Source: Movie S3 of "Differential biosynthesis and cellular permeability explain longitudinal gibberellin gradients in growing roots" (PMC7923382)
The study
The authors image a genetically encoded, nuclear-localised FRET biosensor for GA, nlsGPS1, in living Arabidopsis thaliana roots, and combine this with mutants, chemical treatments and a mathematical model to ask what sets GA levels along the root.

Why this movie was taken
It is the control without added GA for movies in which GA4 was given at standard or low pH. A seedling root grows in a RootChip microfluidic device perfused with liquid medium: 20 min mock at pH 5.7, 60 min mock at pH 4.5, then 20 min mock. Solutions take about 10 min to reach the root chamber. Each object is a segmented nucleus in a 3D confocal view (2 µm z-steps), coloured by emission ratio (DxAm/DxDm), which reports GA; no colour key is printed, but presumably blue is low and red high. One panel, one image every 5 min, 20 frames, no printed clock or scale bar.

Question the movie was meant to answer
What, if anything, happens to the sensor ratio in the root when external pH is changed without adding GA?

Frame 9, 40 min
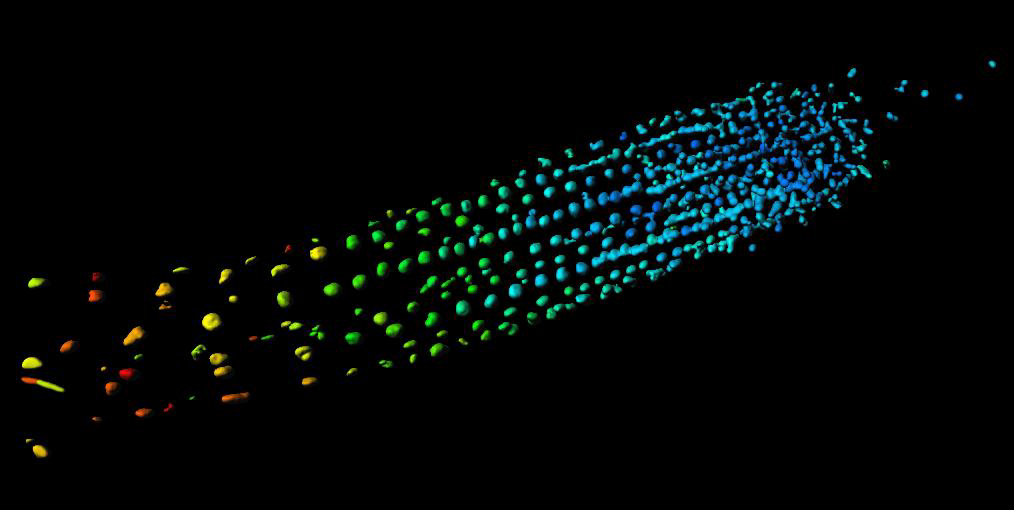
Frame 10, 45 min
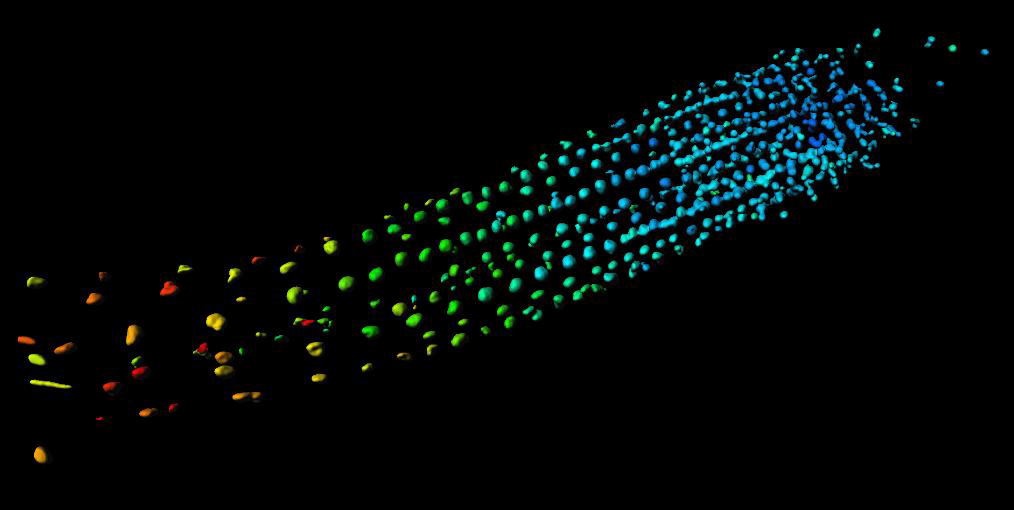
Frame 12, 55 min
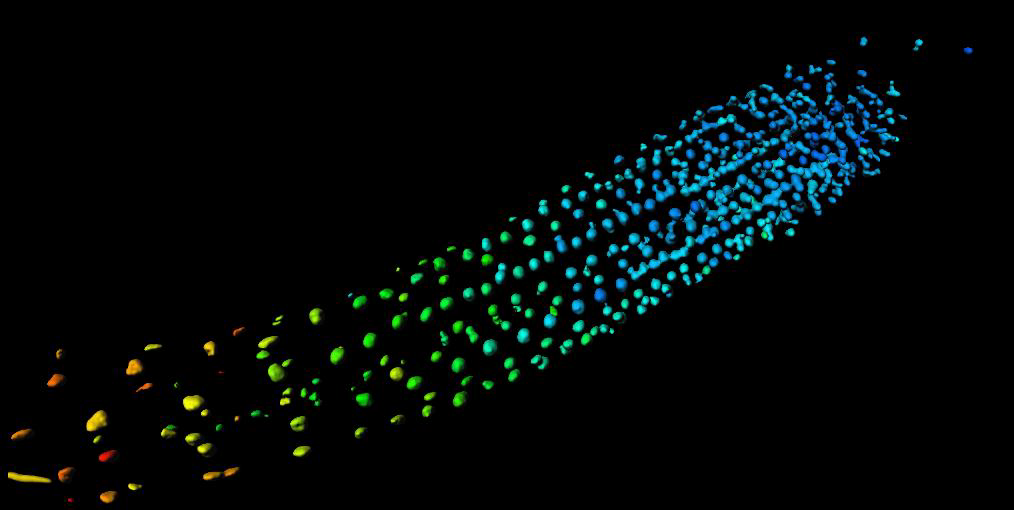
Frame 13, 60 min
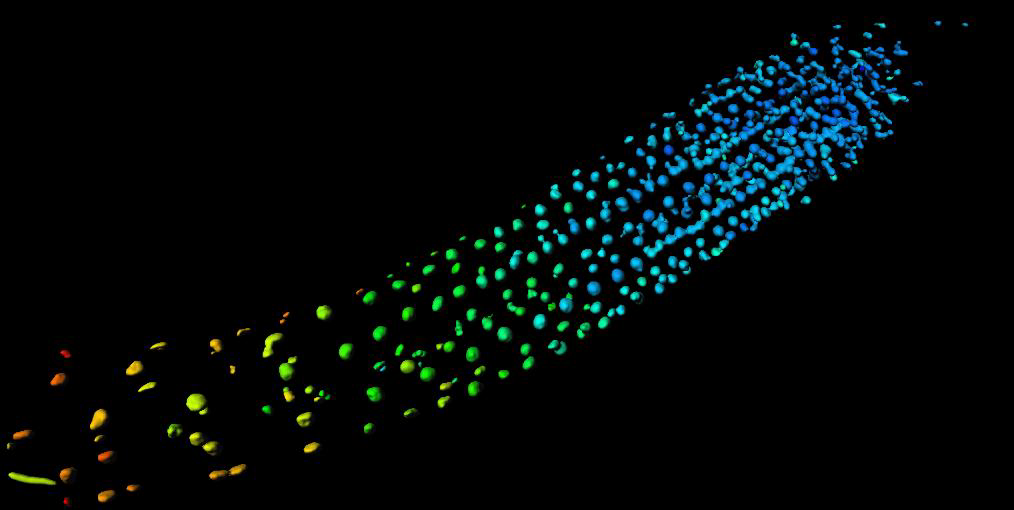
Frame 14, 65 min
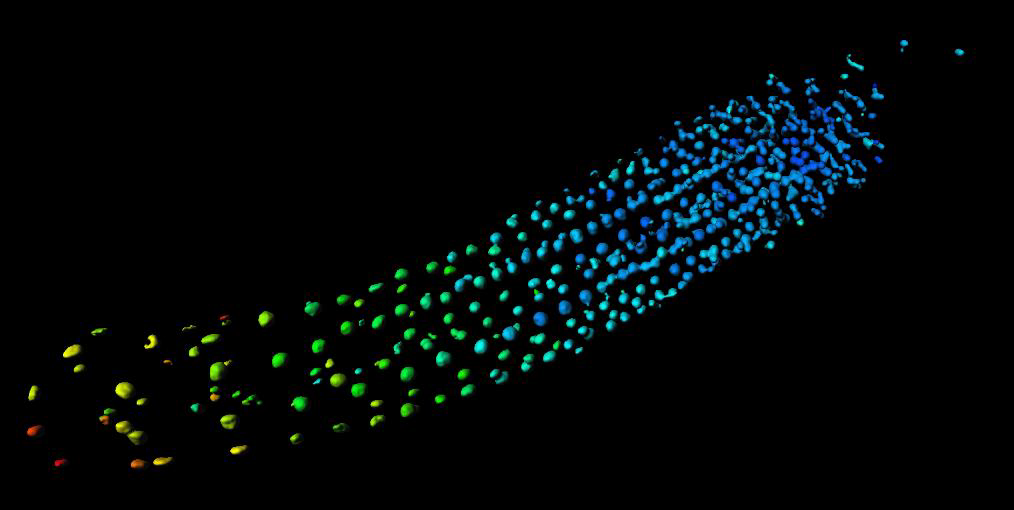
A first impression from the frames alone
The GA-ratio gradient stretches with the tissue instead of being rebuilt at fixed distances from the tip. Seen: before acid, the low-to-intermediate transition stays at a roughly constant distance behind the tip. After the burst, the low-ratio domain becomes longer and the intermediate zone spreads out. By 85-95 min, nuclei far behind the tip have only intermediate ratios, where comparable distances were high at the start. Nuclei separate strongly without the ratio rise their new position would predict. Inference: fast acid expansion outruns GA synthesis and entry, or dilutes GA, so the gradient follows cell history rather than position or cell length. This would separate 'long cells have high GA' from 'elongating cells gain GA'. Confounds: slow downward drift in ratio also moves contours shootward, and the most shootward nuclei leave the view at 65 and 80 min.

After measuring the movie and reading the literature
Acid-driven root stretching carries the gibberellin-sensor pattern along
In one root filmed as it was given acid medium and suddenly lengthened, 58 of 59 tracked nuclei gained less than half of the gibberellin-sensor rise that their new distance from the tip would predict, so the sensor pattern stretched with the tissue for about an hour.

In Arabidopsis roots the gibberellin sensor reads low near the tip and high where cells finish elongating. Is the reading tied to position or carried by each cell? The pH control movie holds an unplanned test, because acid makes the root stretch suddenly. Two tests that would settle the cause cannot be run: there is no reversible or non-responsive sensor in the same acid step, and S1 and S2 cannot repeat the result because GA4 was given with the acid.

I straightened the root, tracked nuclei and turned colour into a relative ratio. Deliberately wrong matches destroy the agreement in nuclear size. Strain in the elongation zone jumps from about 2% to 8-9% per 5 min at frames 8-9.

Before acid the mid-ratio contour holds at 445-460 px from the tip. It ends at 635 px, or 530-580 px after drift correction. Of 59 nuclei followed from frame 8 to 20, 58 gained less than half of the rise predicted by their new position, with no correction and with three; another reference region gives 55-58. Counts of nuclei up to the mid-ratio contour are nearly unchanged (281, 274, 271 in frames 1, 8, 20), while a window of fixed length falls from 281 to 226.

Some results speak against a perfect carry. The count to the low-ratio contour falls from 234 to 204. Starting at frame 10 with multiplicative drift, only 35 of 74 nuclei fall below half. Before acid, the expected gain is so small that the positive control appears only after drift correction. The claim is therefore strongest for the burst, frames 8-16, in this root.

What is seen is a sensor pattern that stretches with the tissue. The cause is untested. Slow GA synthesis or entry, and slow sensor response, both fit; the sensor rises within 10-15 min with added GA4, but GPS1 is slowly reversible. Dilution is not shown, since the fall in tracked nuclei resembles the drift, though the paper's model does lower elongation-zone GA when elongation is faster (Fig. S5B).

The paper says low pH made no substantial difference, citing this movie, and plots S1 and S2 only. For single cells that is nearly right; for distance from the tip it is not. Transport and dilution by growth are standard in models. I did not find this transient reported in ten searches (and so far as the open collection reaches), so it is a new case of a known kind and a caution for ratio-versus-distance plots when growth changes.

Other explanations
1. Downward drift moving the contours. For: meristem q falls 0.264 to 0.206, starting before the burst; it supplies about 30-55% of the raw contour shift. Against: 58 of 59 nuclei miss the gain under all corrections, and nucleus counts are conserved. As whole explanation 0.08.

2. Slow nlsGPS1 kinetics. For: slow off-rate of GPS1 is reported, so a GA fall would be hidden; at low endogenous GA binding may be slow too (inference). Against: q rises within 10-15 min with 50 nM GA4, but at far more GA than endogenous. 0.45 as a major contributor; not separable here.

3. Direct pH effect on the sensor. A brief rise of about 0.03 in the meristem at frame 9, sign opposite to the late fall. No non-responsive control. 0.07.

4. Tilt, cropping, lost nuclei. Meristem stretch of about 4.6% at frames 8-9 and 13-14 suggests some tilt; the tip is cropped at times. Too small for a 1.5x stretch. 0.05.

5. Synthesis or entry actively lowered by acid. Not excluded; drift-corrected nuclei show no clear fall. 0.15.

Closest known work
Nearest opened paper: PMC7923382, the source (opened): same movie and sensor, and a model in which faster elongation lowers GA in the elongation zone at steady state (Fig. S5B). New here: the measured transient, with tracked nuclei, in the S3 root.
PMC12684920 (opened, passages): 2025 root GA model with advection, diffusion and dilution at steady state; dilution has limited effect. No fast-growth experiment in the passages read.
PMC11449061 (opened, passages): GPS2 paper; GPS1 slowly reversible; also GA not correlated with cell length in induced hypocotyls. Supports the sensor-lag rival.
PMC2948011 (opened, passages): theory of gradients from advection and dilution by growth; not roots or GA.
PMC13384898 (opened, passages): wall pH and root strain; no GA gradient.
PMC3358831 (could not be opened): earlier growth-dilution model, known here only through the source.
PMC10414970 (abstract only): root surface pH and growth.

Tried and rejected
2D registration failed at some joins, so roots were straightened first. Raw contour shift rejected as sole evidence because of drift. Dilution rejected as shown: nuclei at high ratio fall about 0.61 to 0.51 (frames 10-20), close to a common multiplicative drift (inference). Frames 10-20 and 14-20 rejected as stand-alone tests: realised fraction 0.01-0.52 and 0.48-1.32 by drift form. S1 pre-GA as positive control rejected: movement too small. S2 frames 1-3 and 5-6 have poor joins and frames 22-23 are duplicates. A null test crashed in a check and was rerun in a check.

